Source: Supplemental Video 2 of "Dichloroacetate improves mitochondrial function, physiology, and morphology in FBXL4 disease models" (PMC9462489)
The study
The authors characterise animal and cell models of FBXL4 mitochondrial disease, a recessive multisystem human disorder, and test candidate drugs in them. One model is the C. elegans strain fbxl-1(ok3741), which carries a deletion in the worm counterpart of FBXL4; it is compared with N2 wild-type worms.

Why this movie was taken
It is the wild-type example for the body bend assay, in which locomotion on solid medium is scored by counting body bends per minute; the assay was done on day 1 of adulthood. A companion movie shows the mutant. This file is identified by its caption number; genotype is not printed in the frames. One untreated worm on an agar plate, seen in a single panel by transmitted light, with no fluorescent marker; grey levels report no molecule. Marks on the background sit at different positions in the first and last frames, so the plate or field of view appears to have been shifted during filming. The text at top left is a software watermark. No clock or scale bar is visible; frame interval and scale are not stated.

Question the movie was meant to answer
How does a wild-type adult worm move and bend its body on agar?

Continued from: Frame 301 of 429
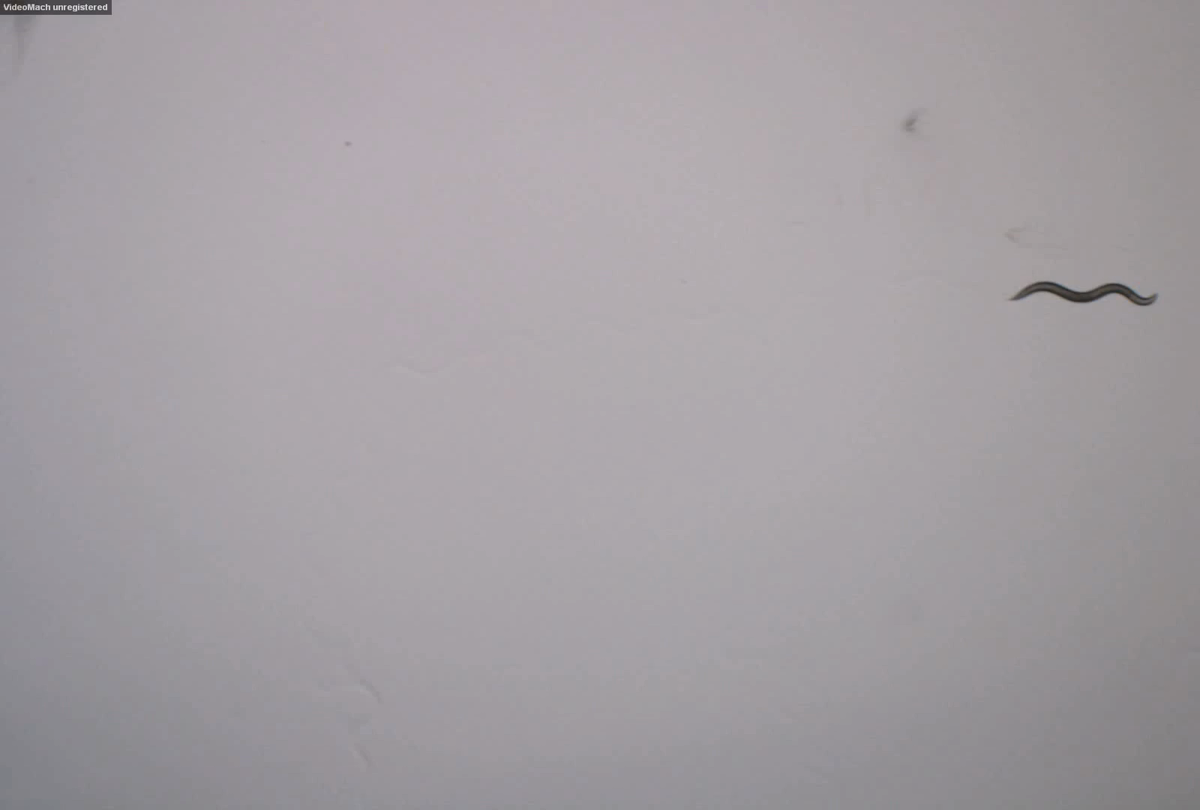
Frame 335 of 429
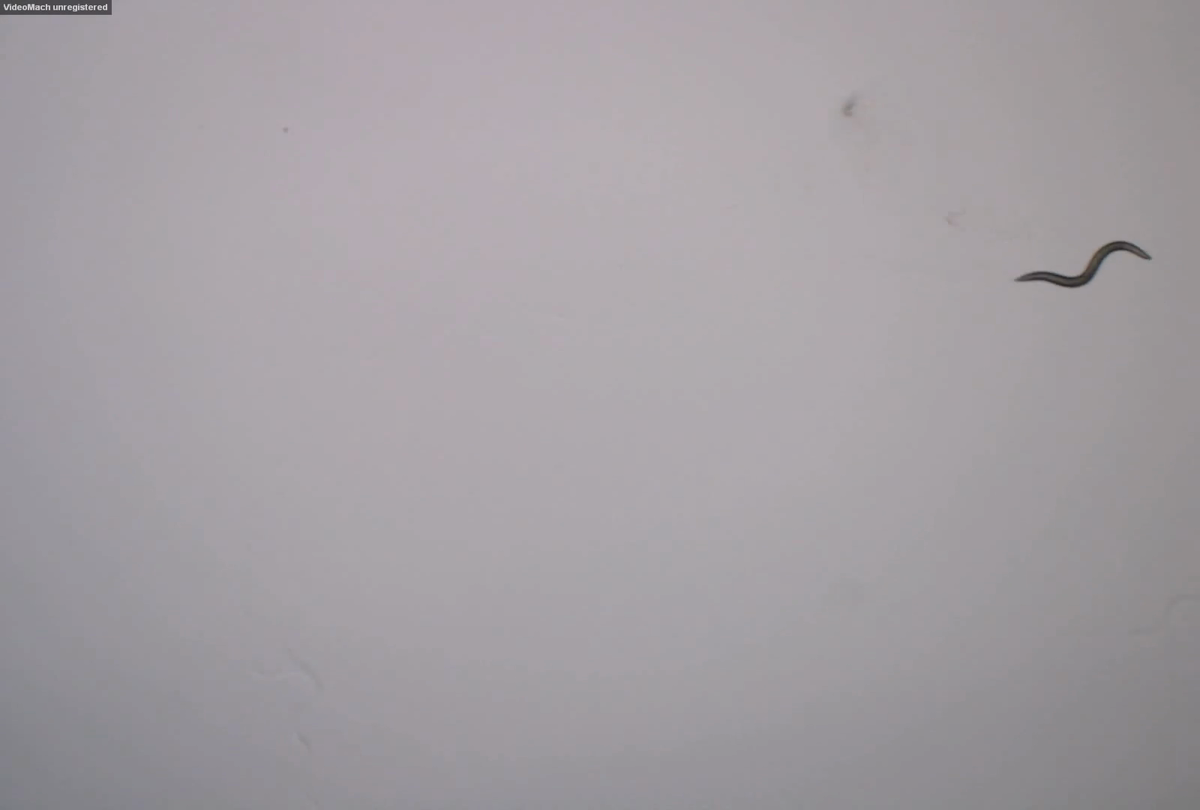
The worm answers the open question about the jolt: it keeps crawling forward with no visible reversal, so the backward-command circuit probably stayed quiet. Measured against the plate marks, which shift again near the end with the view, it gains about 0.4 body length. Its tail creeps at first and moves fastest in the last few frames.

The recovery goes with a strong head swing, the largest so far. The head bends almost at right angles to the body by frame 312, then arches back over to form a new crest by frame 335. The trough behind it stays nearly fixed on the agar and now lies just behind mid-body, roughly twice as deep as the bends before it, so grip and tailward propagation persist. The swing also steers the front half toward one side.

Stronger head-muscle excitation probably makes the deep bend and the steering, while a renewed rhythm restores the speed. Mechanical arousal could contribute, but the two earlier recoveries came without an evident jolt.

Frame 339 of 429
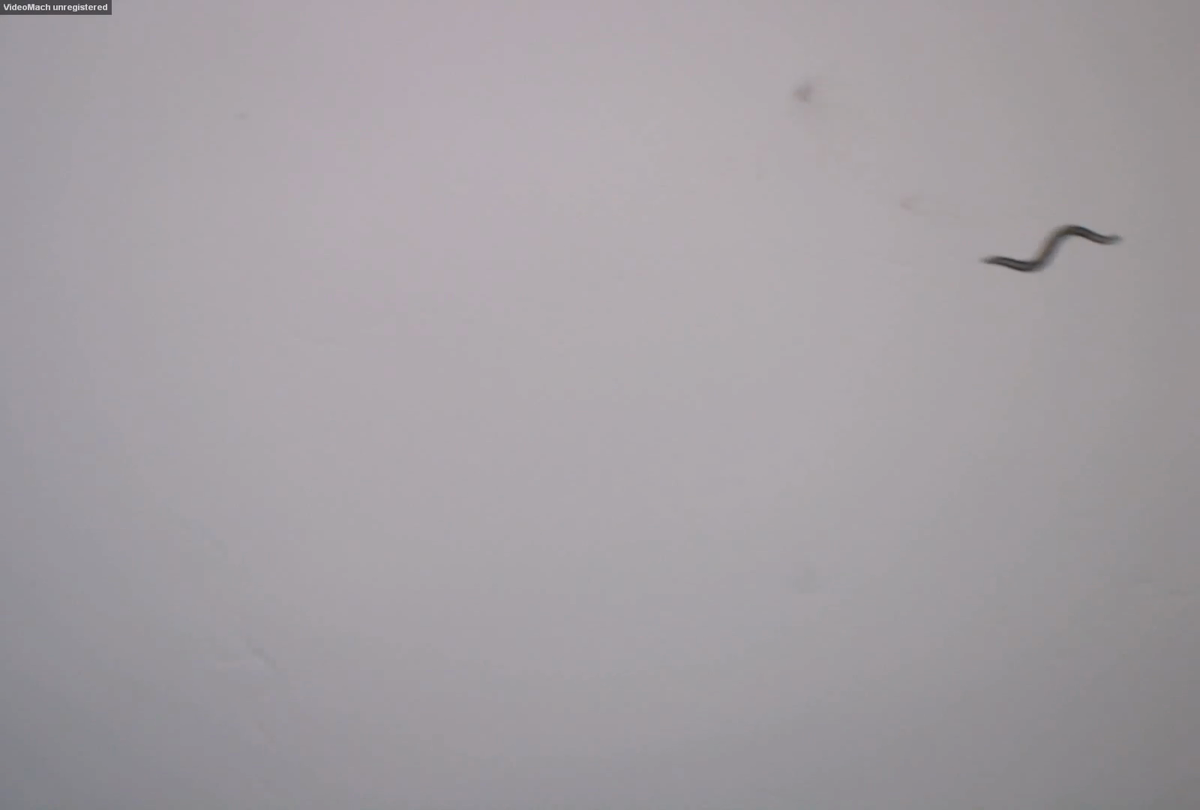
The worm keeps crawling forward at a brisk pace, so the recovery that began with the strong head swing is holding. The plate or view moves again, making the animal seem to slide backward, but relative to the plate marks both head and tail advance by roughly 0.1 body length in four frames. That is at least comparable to its earlier fast phases, although motion blur makes the estimate rough.

The crest behind the head and the deep mid-body trough stay almost fixed on the agar as the body slides through them, and the old shallow crest is running off the tail. The posterior muscle is therefore probably being recruited into the deeper bend by the B-type motor neurons. At the front, the head flattens and its tip starts to level out, probably as contraction shifts to the opposite side to begin the next bend.

No reversal accompanies this new plate movement, though four frames are too few to exclude a delayed response.

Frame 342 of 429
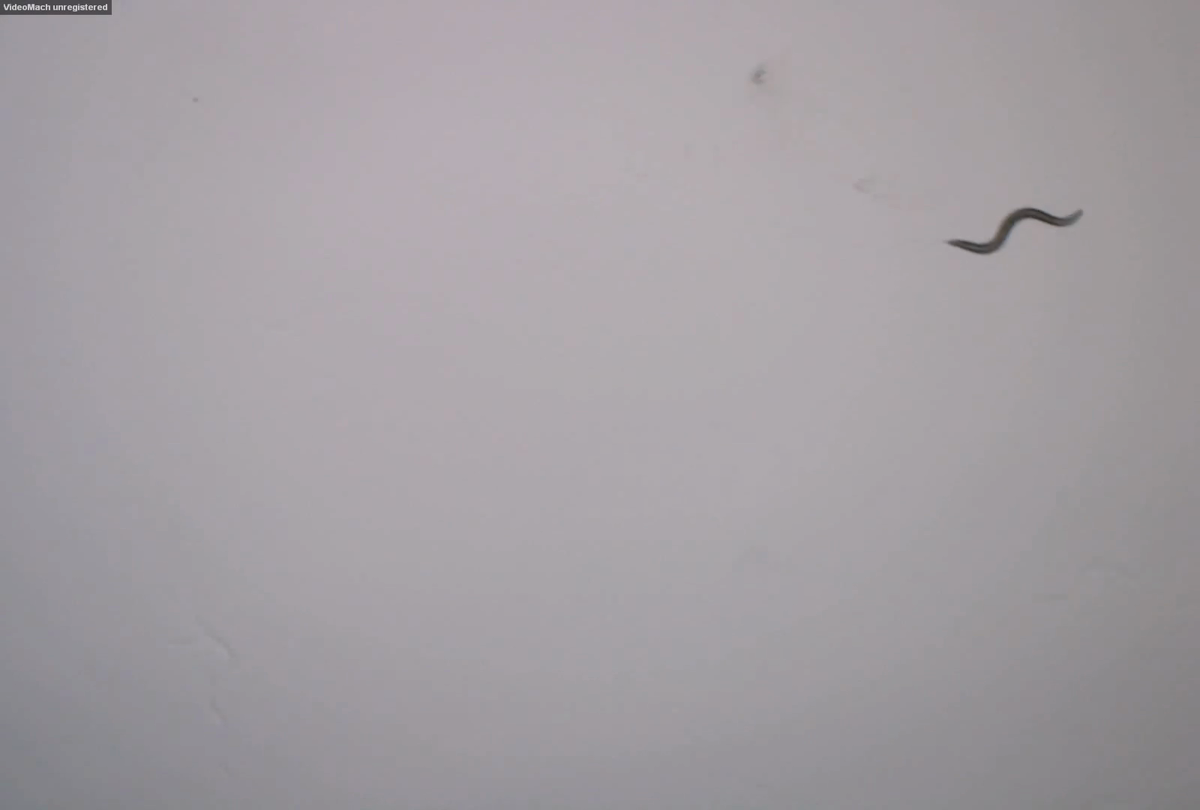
The worm starts its next bend while still crawling forward. Its head tip, which was levelling out at frame 339, now turns up toward the opposite side, making a new shallow trough just behind it. This supports the earlier reading that contraction was shifting across the head: muscle on the newly concave side is probably shortening under cholinergic drive, while GABAergic neurons help relax the other side.

The view or plate is still moving, so the worm's apparent backward slide is not locomotion. Measured against the plate marks, head and tail gain roughly 0.05 body length in three frames, close to the earlier fast pace. The anterior crest and deep trough stay almost fixed on the agar as the body slides through them, so the head begins a new bend while the previous ones are still propagating tailward with little slip.

There is still no reversal despite the continuing plate movement, though the interval remains short.

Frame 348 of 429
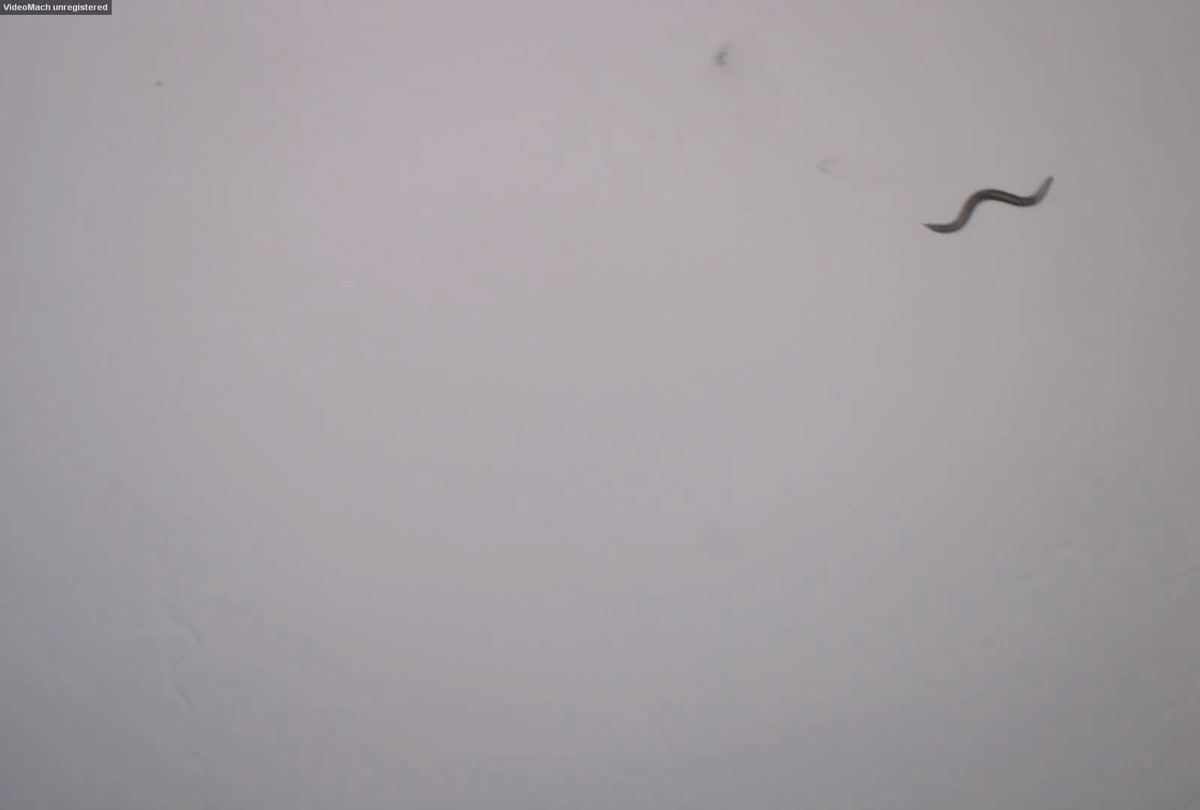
The worm completes the head bend it had just begun while still crawling forward. The head tip keeps sweeping toward the same side throughout, roughly doubling its height above the trough behind it and rising past the level of the mid-body crest. The shallow flexion has therefore become a full new bend, probably as head motor neurons such as SMD and RMD keep exciting muscle on the concave side while the opposite side relaxes.

The view is still moving, but relative to the plate marks the tail gains about 0.1 body length in six frames, so the brisk pace holds. The head moves mostly sideways as it sets the next stretch of path. The new trough, the crest and the older deep trough all stay nearly fixed on the agar, and the older trough now occupies the posterior quarter. Posterior muscle is thus reproducing the deep bend the head made earlier, with little slip.

Still no reversal follows the plate movement, making an escape response less likely.

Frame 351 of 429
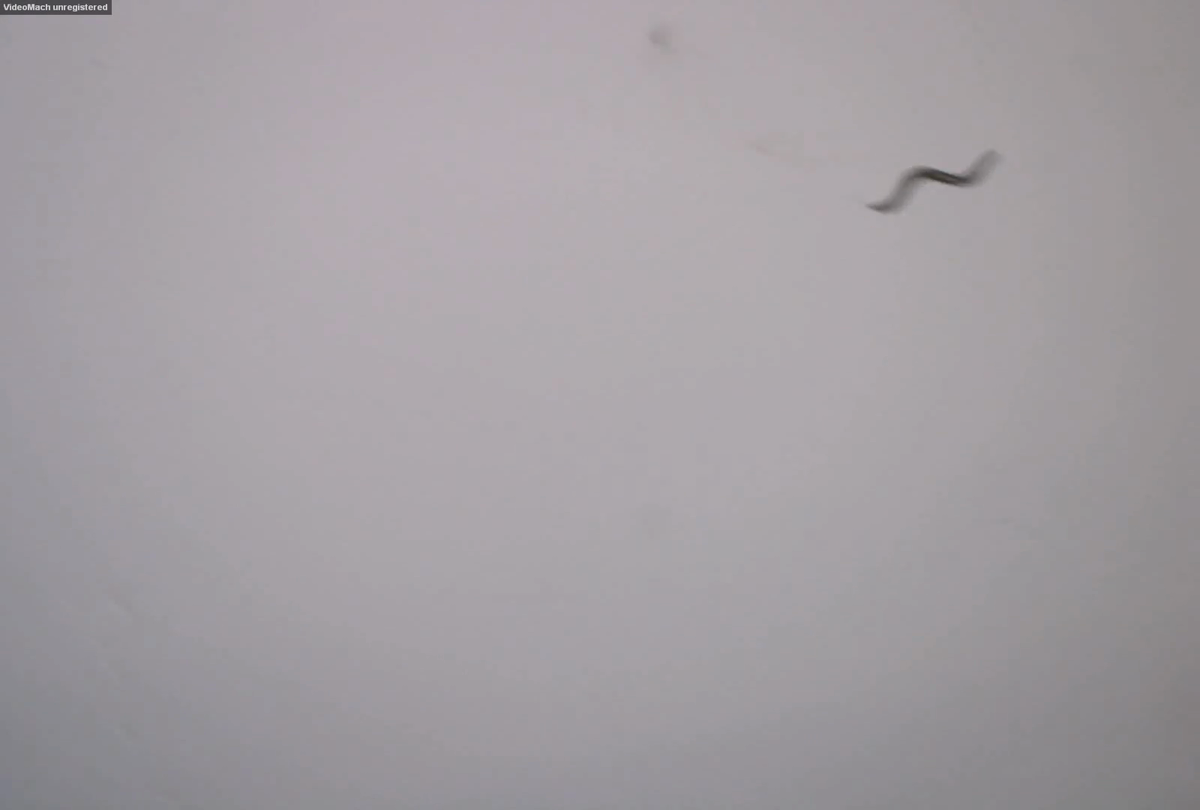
The worm is still crawling forward, and its newest head bend is nearing the end of its sideways swing. In the sharper frames, the head tip now moves mainly forward along its slanted path rather than farther to the side. The tip also points slightly less steeply, so excitation of the concave-side head muscle is probably levelling off before contraction switches sides. The next bend has not clearly begun.

The view or plate is still moving, which explains the apparent backward slide. Relative to the plate marks, head and tail gain roughly 0.05 body length, consistent with the brisk pace, though blur makes this approximate. The new trough, the crest and the older posterior trough stay nearly fixed on the agar, so tailward propagation continues with little slip.

No reversal appears, which adds only slightly to the evidence that the plate movement did not trigger an escape response.

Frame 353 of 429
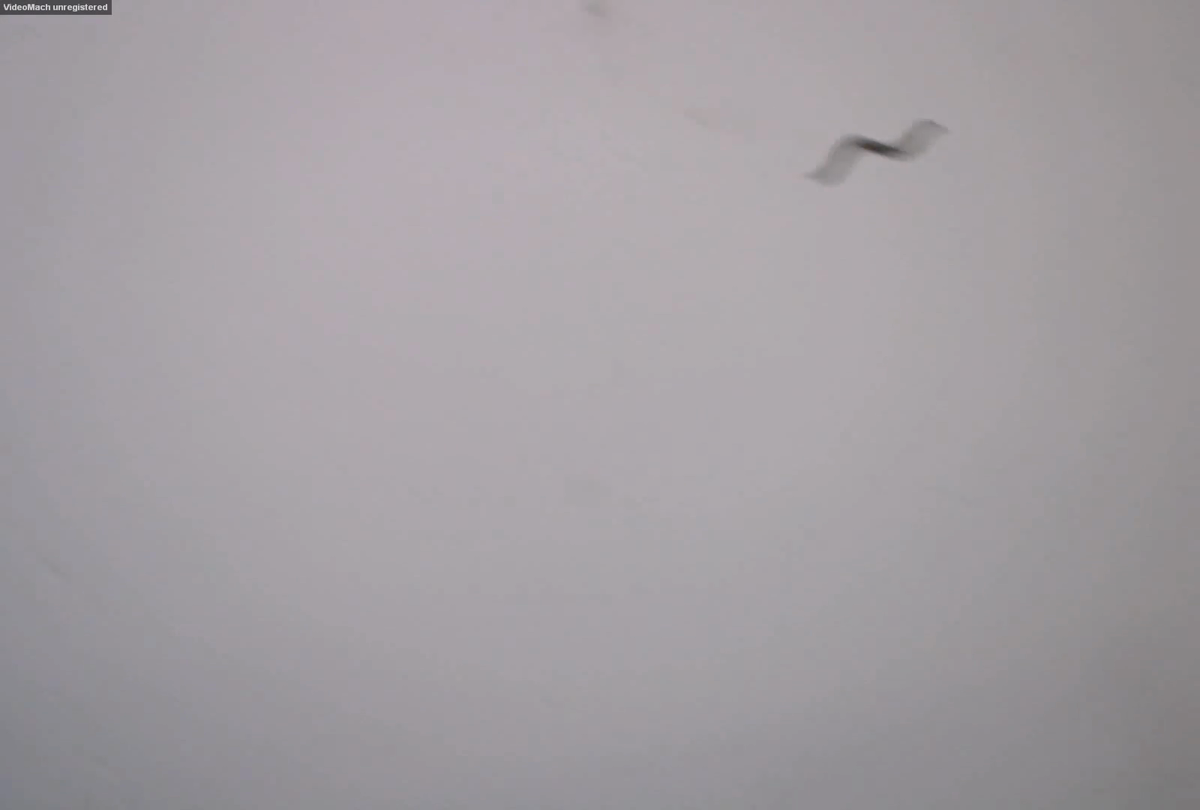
The worm is probably just starting to switch its head bend to the other side, as the levelling-off in the last note suggested. The head tip, which was still slanting steeply, begins to flatten toward its direction of travel by frame 352, and frame 353 is consistent with this, though too smeared to confirm it. If real, excitation of the concave-side head muscle is giving way to the opposite side, so a new crest should form just behind the tip.

The rest of the body holds its forward-crawling posture, with the crest and the troughs on either side barely shifting relative to the plate marks. The head gains perhaps 0.05 body length, but the tail's advance is lost in blur, so speed cannot be judged over two frames. The view is moving fast, and the dark mid-body is the segment lying along that movement, not a zone of stronger contraction. No reversal is visible.

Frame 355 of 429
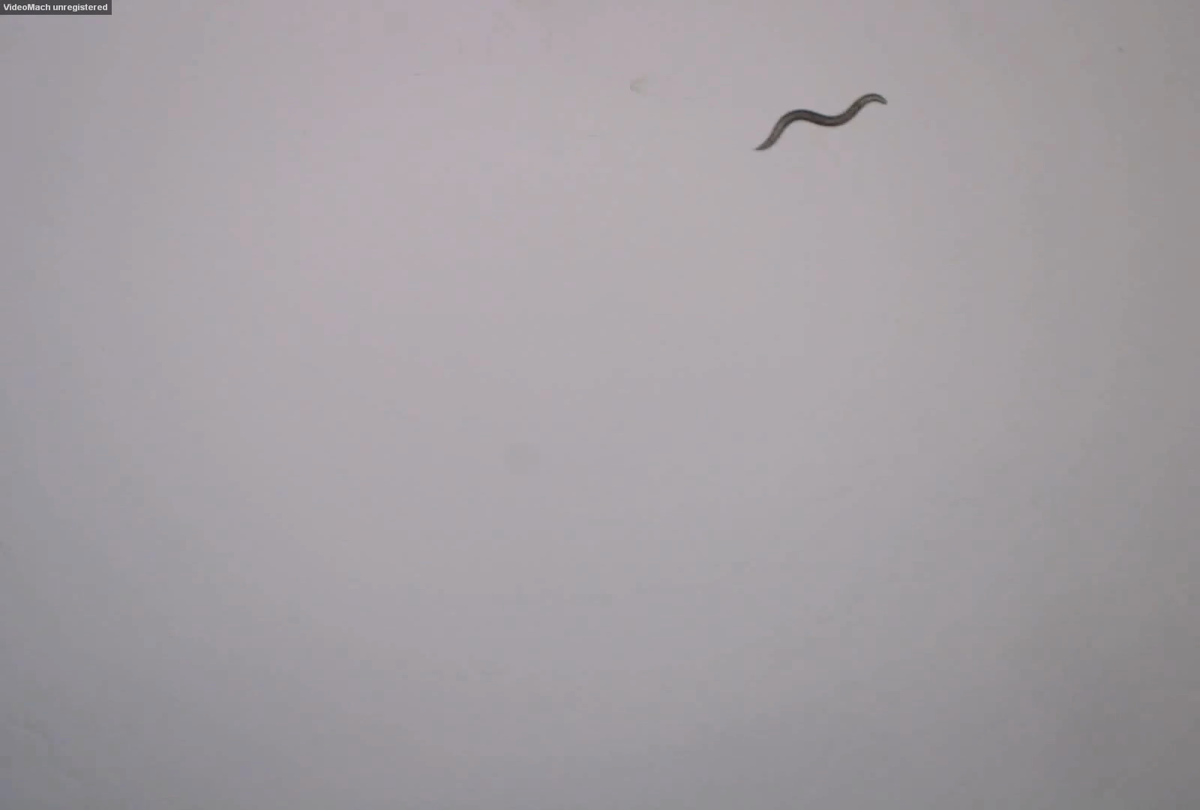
The worm has switched its head bend to the other side, which confirms the change suspected in the smeared frames. By frame 355 the pale tip has turned over and points back across the line of travel, with a small new crest just behind it. Head muscle on the newly concave side is therefore probably contracting while the opposite side relaxes, and this crest should pass tailward next.

The head last crossed the body's line toward this side near frame 328 and does so again near frame 352, so one head cycle takes about 24 frames, matching the earlier fast rhythm of about 25. The new crest lies about half a body length ahead of the older one, so the wave keeps its usual length.

The plate marks account for nearly all the apparent backward slide; relative to them the crest and trough barely move, and the head gains only a few hundredths of a body length. There is no reversal, so forward drive probably continues.

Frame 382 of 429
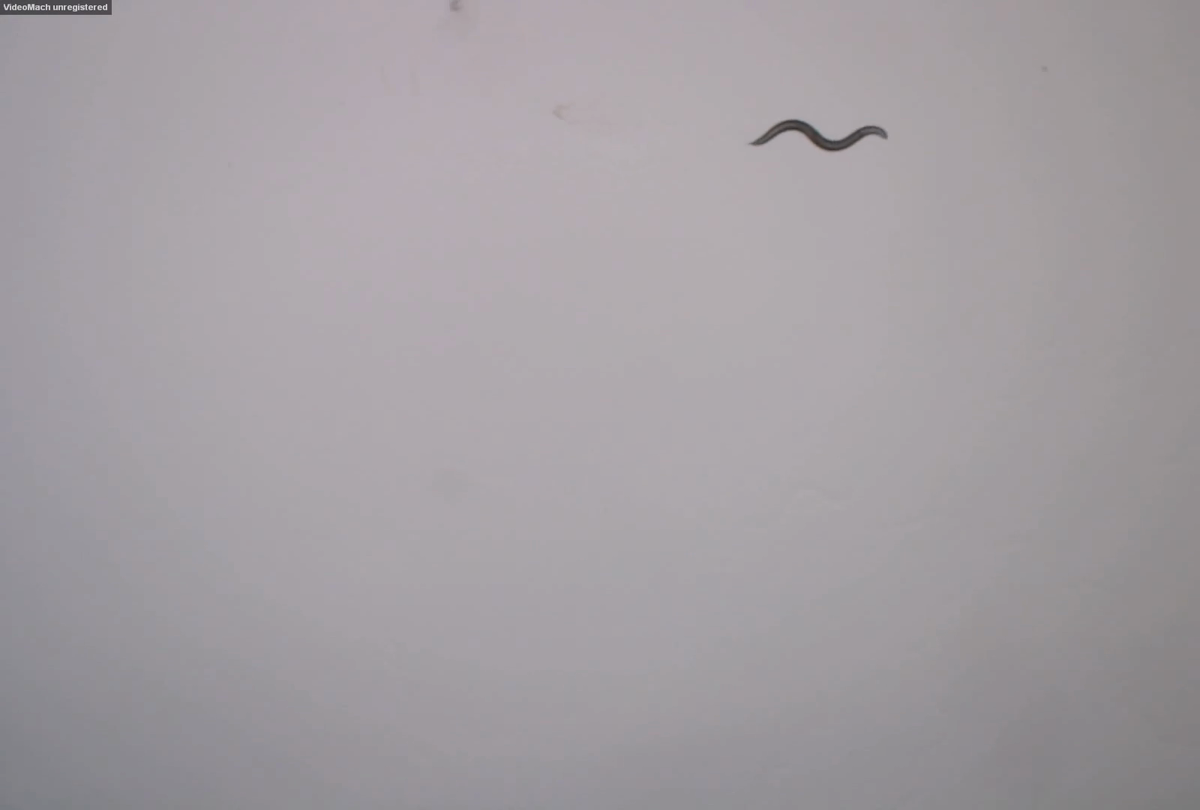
The worm crawls forward at its brisk pace, completing one full head cycle in about 26 frames. Its head deepens the bend that had just begun, reaches its furthest swing past the body's line near frame 360, then sweeps back by frame 373 and curls over again by frame 382. This holds the fast rhythm of about 25 frames.

Measured against the plate marks, the worm gains roughly half a body length. The small crest behind the head at frame 355 stays almost fixed on the agar and is now the posterior crest, with a new one a little over half a body length ahead. Posterior muscle is thus reproducing the head's bend, probably relayed by B-type motor neurons.

The strong swing also brings the tilted body back to nearly level, the same steering correction seen twice before. Still no reversal follows the plate movement, so a delayed escape response is now unlikely.

